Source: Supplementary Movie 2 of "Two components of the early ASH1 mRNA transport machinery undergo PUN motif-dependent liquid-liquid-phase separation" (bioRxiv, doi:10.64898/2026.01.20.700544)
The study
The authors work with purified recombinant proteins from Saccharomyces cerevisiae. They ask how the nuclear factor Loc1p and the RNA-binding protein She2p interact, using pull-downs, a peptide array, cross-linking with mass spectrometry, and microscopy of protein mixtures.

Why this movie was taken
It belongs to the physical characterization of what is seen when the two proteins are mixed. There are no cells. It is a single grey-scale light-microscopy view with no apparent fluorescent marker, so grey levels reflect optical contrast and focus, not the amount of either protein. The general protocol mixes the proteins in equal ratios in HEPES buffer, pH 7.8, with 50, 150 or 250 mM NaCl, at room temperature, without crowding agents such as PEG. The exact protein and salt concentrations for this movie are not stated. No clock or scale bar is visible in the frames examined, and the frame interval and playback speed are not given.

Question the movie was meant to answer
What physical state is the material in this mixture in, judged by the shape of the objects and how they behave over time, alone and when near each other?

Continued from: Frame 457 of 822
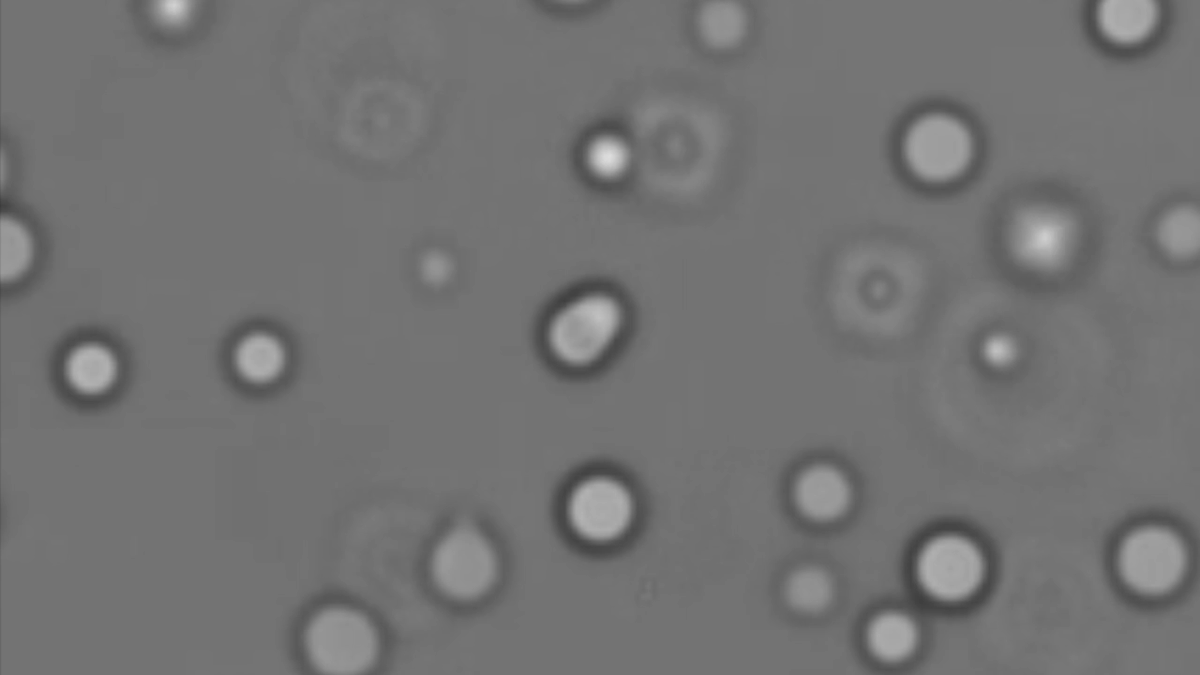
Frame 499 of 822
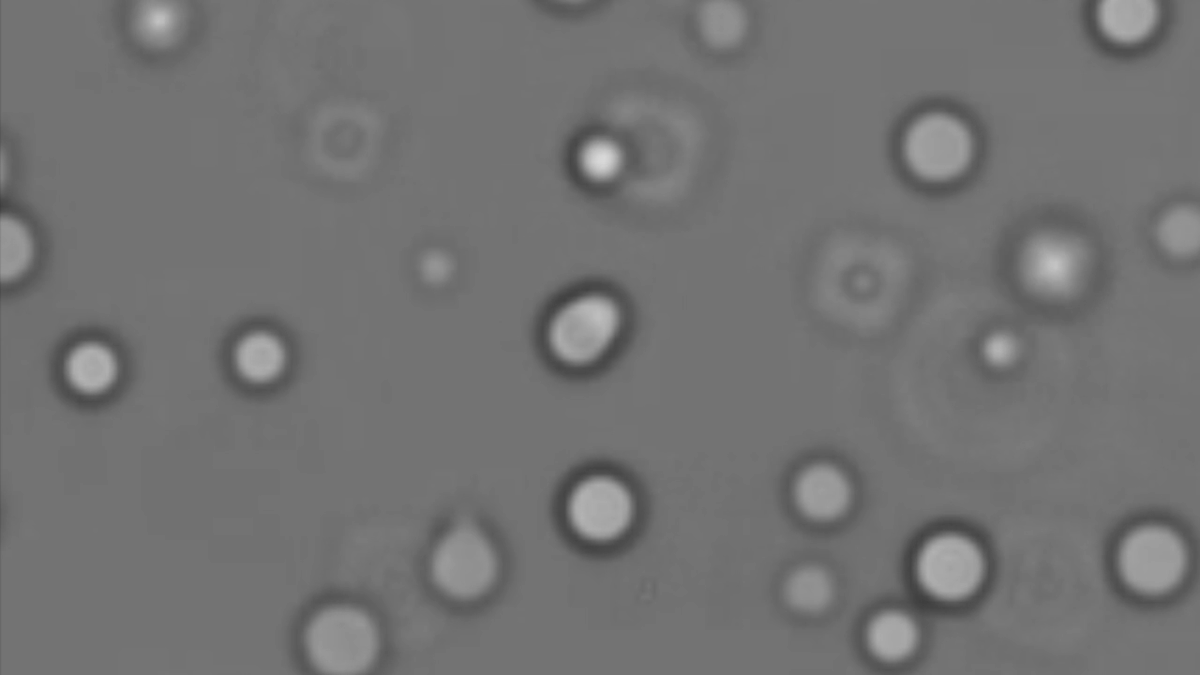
The central pair is continuing to behave like a very viscous liquid: the joined body has shortened to about 1.4 times its width, its outline is close to an oval, and the notch between the two condensates is barely visible. The change per frame is a little smaller than before, as expected when surface tension has less curvature left to smooth. A faint inner boundary and some elongation remain, so fusion is incomplete.

Suspended condensates kept wandering without joining. The ringed body beside the small bright one drifted left until its rings passed partly behind it, yet neither changed shape, consistent with different depths. The diffuse bright condensate on the right moved down toward the compact spot but stayed apart. Leftward drift of several others against this one's slight rightward shift again fits weak flow plus Brownian motion.

The compact right-hand spot has dimmed to roughly 60% of its highest contrast and widened, while staying round and fixed. A small droplet merging with, and spreading over, the flat one beneath it would look like this. The teardrop did not visibly change.

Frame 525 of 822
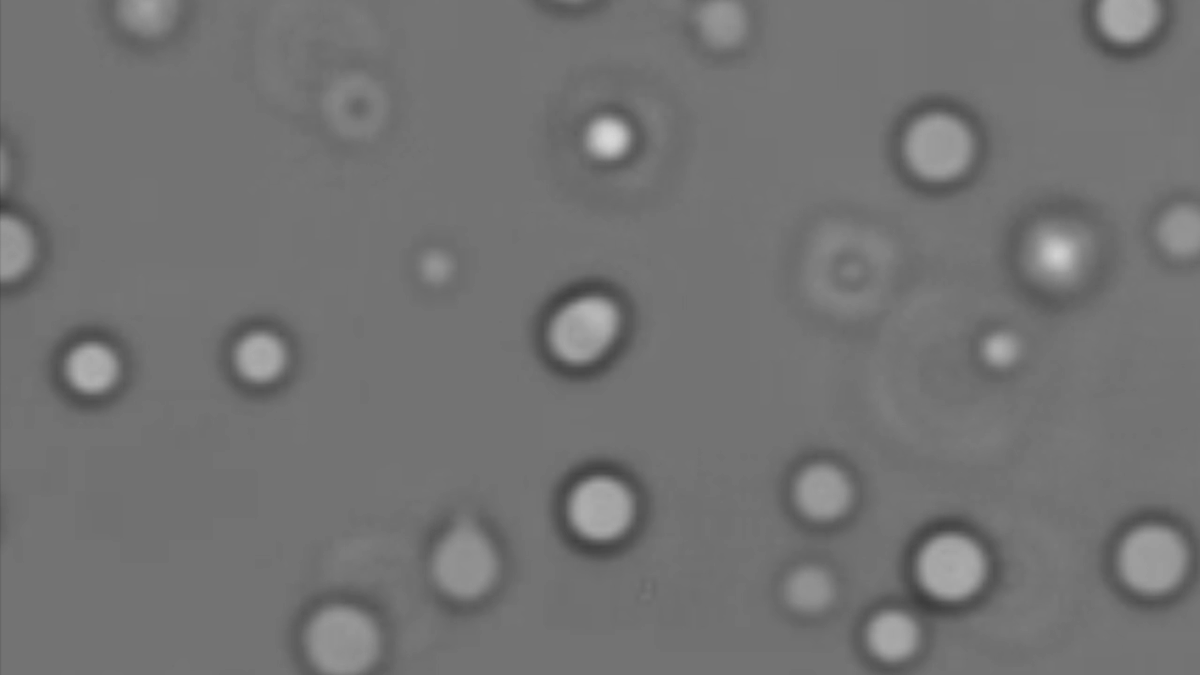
The suspended condensates are still passing one another without fusing. The small bright one above the central pair moved slightly upward as its ringed neighbour slid left, until the faint rings surrounded it almost concentrically. This could be mistaken for engulfment, but the bright body kept its size and outline while the rings approached gradually and faded, so one probably lies above or below the other.

The condensate at upper left broadened from a compact spot back into a soft disc as it drifted upward. This reversal supports the earlier reading that it changed depth rather than lost protein. The diffuse condensate on the right retreated slightly from the compact spot and became more concentrated, again without contact.

The central body continued to relax, from about 1.38 to 1.34 times its width, with a weak notch and faint inner boundary. The step is small because the interval is short and little curvature remains to drive it; it stays on the same smooth decay as before, so there is no sign of gel-like arrest. The compact right-hand spot widened further into a soft disc. The persistent teardrop shows no relaxation.

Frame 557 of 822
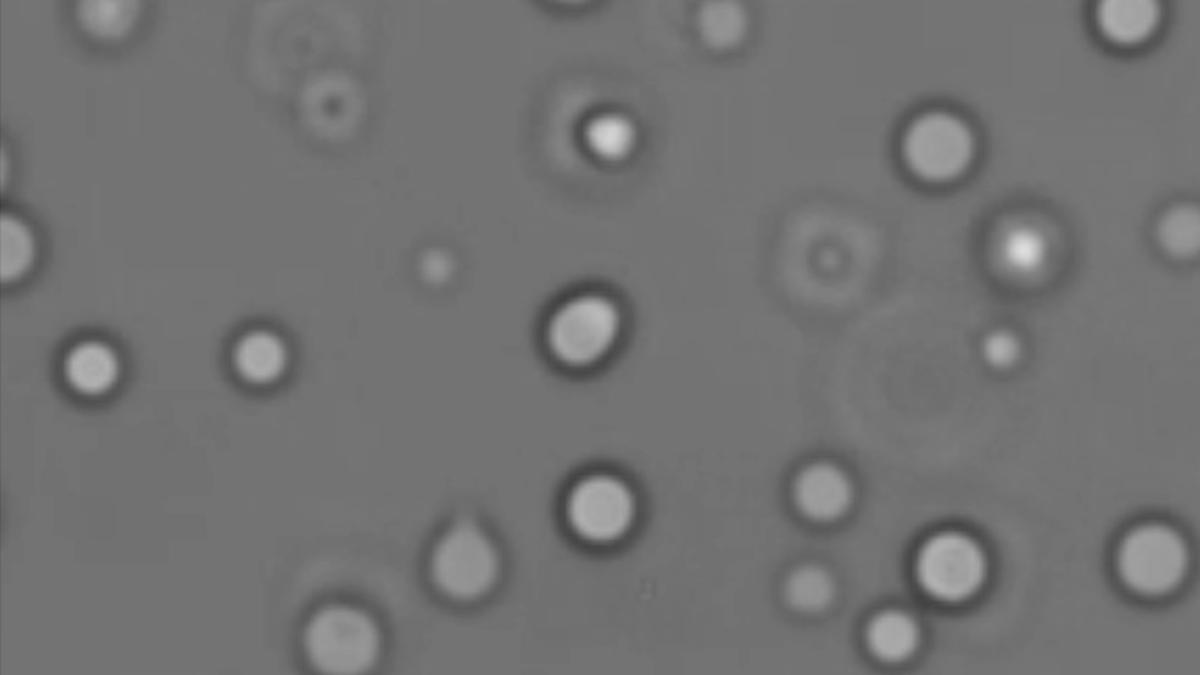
The ringed condensate that seemed to surround the small bright one has separated from it again, which rules out engulfment. Its rings moved from the lower right of the bright body to its left, while the bright body jiggled up and back and kept its size, so the two only passed at different depths.

Nearly all the strongly defocused condensates drifted left at a fairly steady pace, including the one at upper left, the diffuse bright one and the ringed bodies on the right. Settled condensates did not move, and the small bright one had almost no net displacement. This coherence favours weak flow more clearly than before, probably slower near the glass, with Brownian jitter on top.

The central body has rounded a little more, its long axis falling from about 1.34 to 1.29 times the short one, with only a trace of the inner boundary left. It is shortening along its length and widening across it, as a liquid does when surface tension rounds it. The compact right-hand body is now a soft, round disc in place of the bright spot. The teardrop is unchanged, so whatever holds its tip still does.

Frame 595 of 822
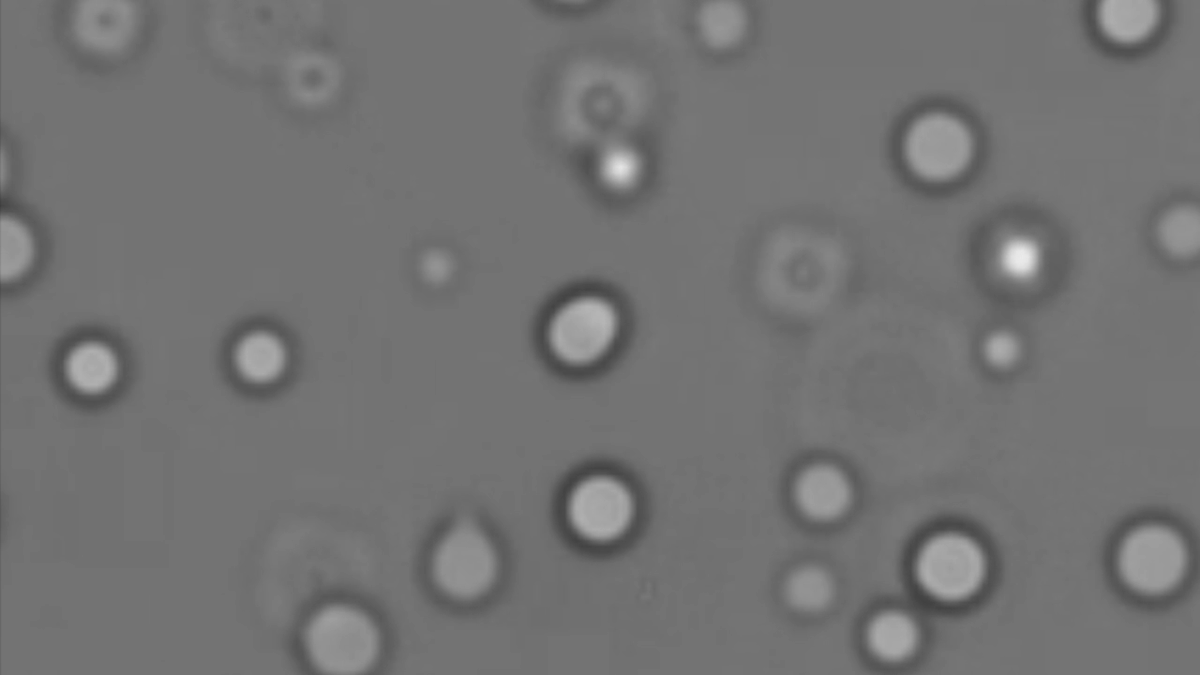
The suspended condensates are still diffusing in three dimensions without joining. The small bright one moved down toward the central pair, while its ringed neighbour shifted up and right to lie above it. Their relative position changed freely, which argues against a bond or tether. The bright body also went from a sharp-edged disc to a softer, concentrated spot while settled condensates stayed equally sharp, so it probably changed depth rather than composition. At upper left, a soft disc gained a dark centre and ring, another sign of vertical movement.

Most other ringed bodies drifted left again, supporting weak flow. One slid out from behind the large settled condensate at lower left, leaving it round and in place, as expected for passage at another depth.

The central body is rounder again, its long axis now about 1.25 times the short one and its notch almost gone. The rate keeps falling as the shape nears a circle, which is viscous relaxation rather than arrest. The teardrop did not change.

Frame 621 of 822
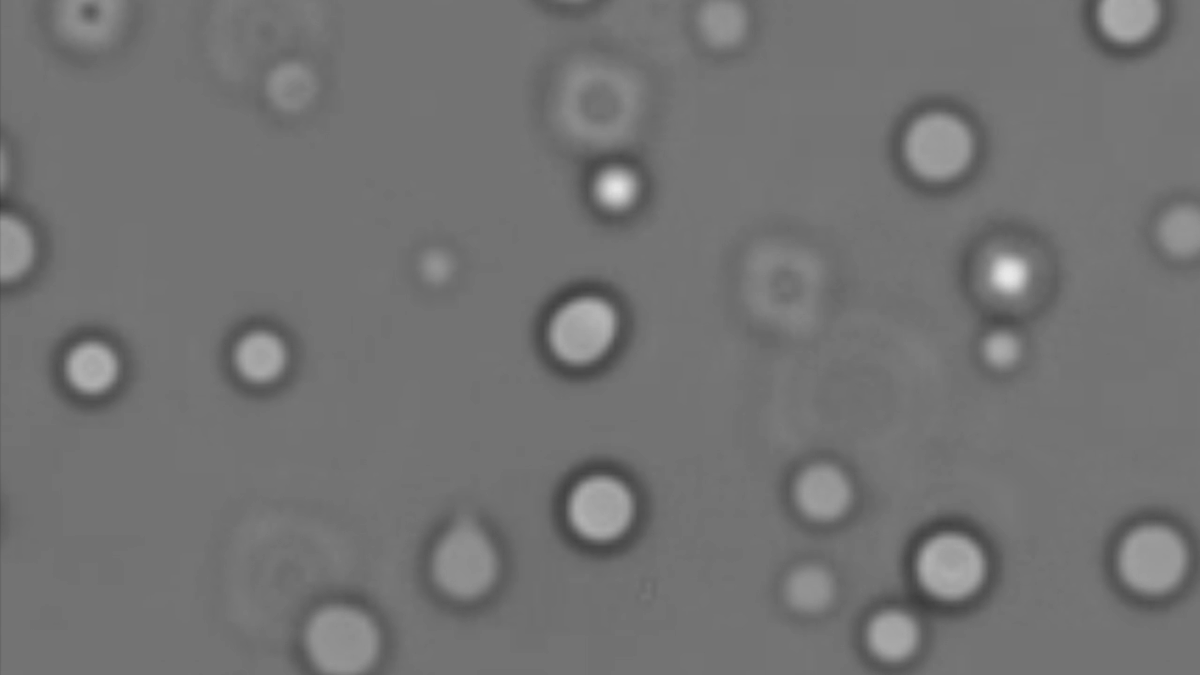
Two mobile condensates are approaching settled material, but neither has made a contact that tests fluidity. The diffuse bright condensate on the right drifted down and left toward the compact spot until their dark diffraction fringes meet; the bodies remain separate, and the spot has neither moved nor deformed. The small bright condensate came further down toward the central pair and regained a crisp rim while its ringed neighbour stayed almost still. It is therefore probably moving back toward the depth of the settled bodies, and the widening gap again argues against a tether.

The other strongly defocused condensates moved left by broadly similar amounts, fitting weak flow, while the small one at upper left changed from a ring to a soft disc, as a depth change would produce.

The central body rounded slightly more, from about 1.25 to 1.22 times as long as wide. The step is too small to judge by eye, but it continues the slow decay seen since contact, so a viscous liquid explains it better than a gel that has set. The teardrop is unchanged.

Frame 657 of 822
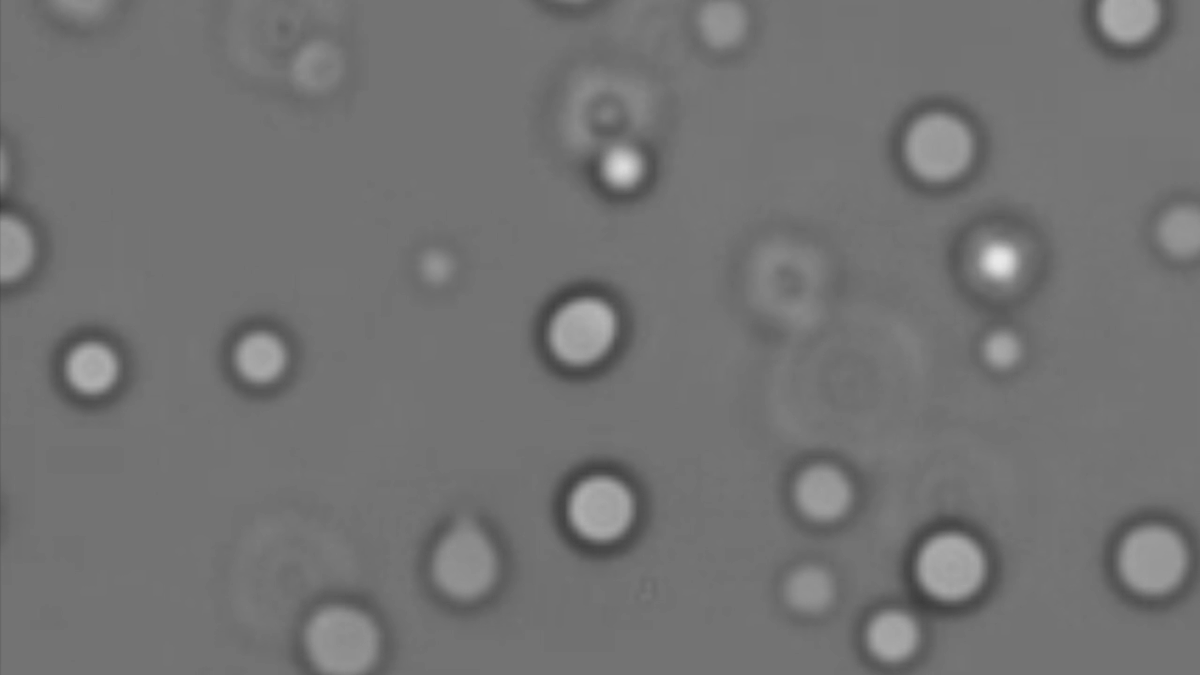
Both mobile condensates that were nearing settled neighbours turned back, so neither approach became a fusion test. The small bright one above the central pair first hovered, then moved up until it overlapped its ringed neighbour, which had shifted slightly down. Their unequal focus still points to different depths. The diffuse bright condensate on the right retreated from the compact spot, leaving it round and in place; their fringes had overlapped without any lasting bond forming.

The shared leftward drift has largely stopped. The ringed bodies near the centre and at lower left barely moved or edged right, and the soft disc at upper left moved up and right. Flow is therefore weak and intermittent, and Brownian motion probably dominates here.

The central body is a smooth oval and is still relaxing, its long axis falling from about 1.22 to 1.19 times the short one. It is also widening slightly in area, as the other settled discs are, which suggests that it spreads on the glass while it rounds. The teardrop keeps its tip.

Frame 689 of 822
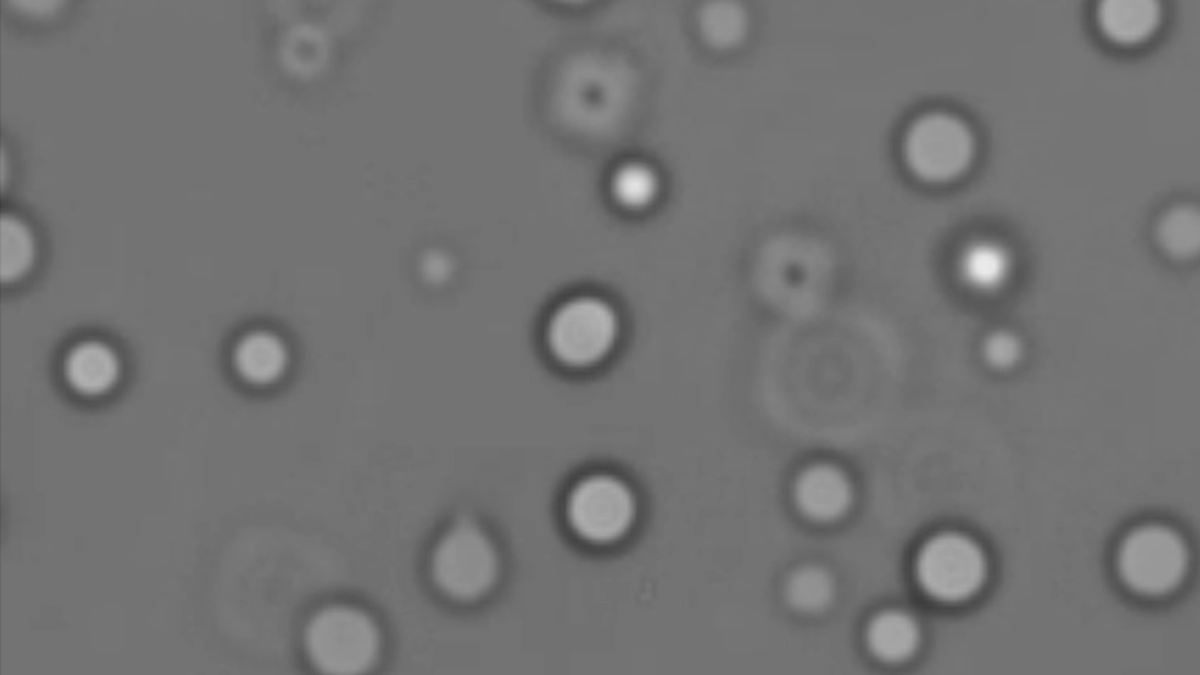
The small bright condensate has again slipped free of its ringed neighbour, so their overlap left no bond: the bright body moved down and right while the ringed one moved up and left, each keeping its own outline. The latest crossing therefore fits passage at different depths and says nothing about fluidity.

Leftward drift has resumed, mostly late in the interval, in the wide ring right of centre, the diffuse bright condensate and the bodies along the upper left, but the small bright one and the dark-centred body near the wide ring do not follow it consistently. Weak, intermittent flow plus Brownian motion still explains this. The wide ring also tightened and the upper-left disc became a dark-centred ring while settled condensates stayed equally sharp, so both probably changed depth.

The central oval rounded a little further, to about 1.16 times as long as wide, so slow liquid relaxation goes on. The teardrop did not relax; since the central body does flow, pinning or hardening confined to the teardrop is the likelier reason.

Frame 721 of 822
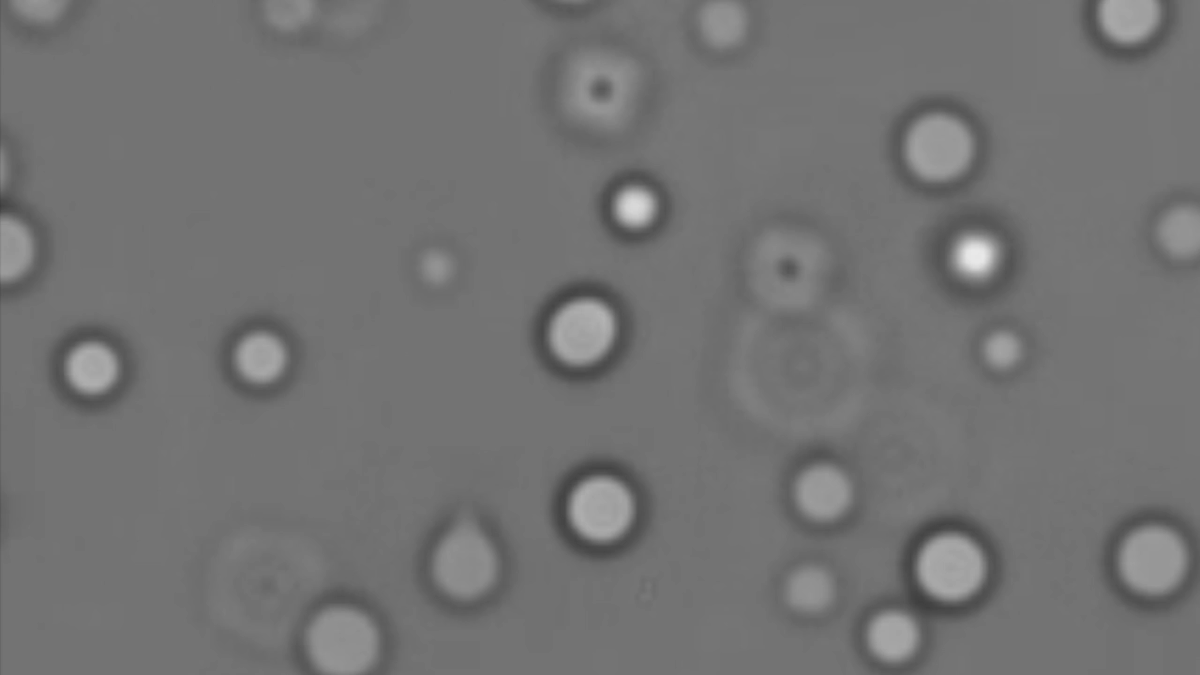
The suspended condensates are being carried past the settled ones by weak flow, again without any fusion. On the right, the two faintest, widest rings drifted left fairly steadily and farthest, while the dark-centred body and the diffuse bright condensate moved only slightly. Faster flow farther from the glass would explain this, but the equally faint ring at lower left moved little, so the flow is uneven or Brownian motion adds much of the scatter. The wide ring's edge now overlaps the dark-centred body, yet both keep their own outlines, as expected at different depths.

The small bright condensate held its place, then moved down toward the central oval late in the interval, away from its ringed neighbour, so they remain unbound. At upper left, the dark-centred ring became a soft disc again, another depth change.

The central oval is only slightly rounder, about 1.15 times as long as wide, as expected late in a decay toward a circle. The teardrop keeps its tip, and the compact right-hand body stays round and fixed.

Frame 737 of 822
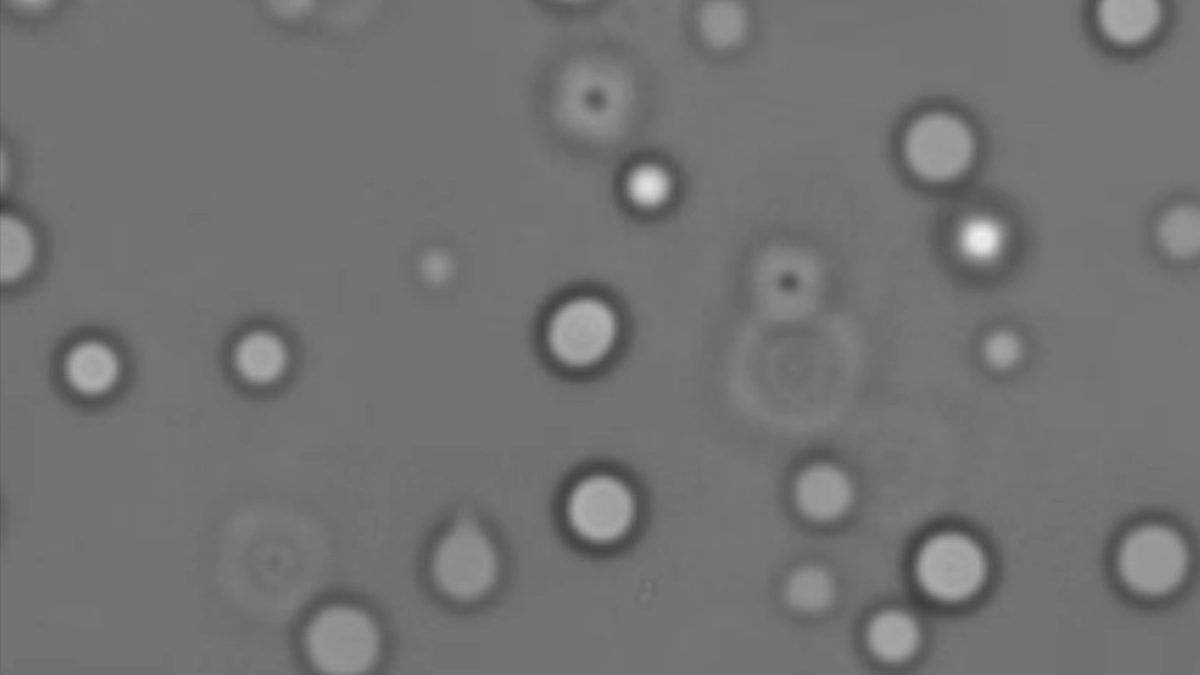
Brownian motion now dominates the suspended condensates: the two mobile bright ones and the wide ring at lower left moved upward, while the dark-centred body and the ringed neighbour above the central oval moved down. Such opposite moves over the same short interval cannot come from one uniform flow, although the wide ring right of centre still crept left.

These moves brought new overlaps but no fusion. The dark-centred body slid further over the wide ring, and both kept separate outlines, as expected at different depths. The small bright condensate reversed its late descent and approached its ringed neighbour again until their dark fringes met. The diffuse bright condensate neared the large settled disc above it, which stayed round and in place, so only their fringes interact so far.

The central oval, teardrop and compact right-hand spot show no clear change over so short an interval. For the central body, that is what a slow relaxation close to its end would give, so it is not evidence of arrest.

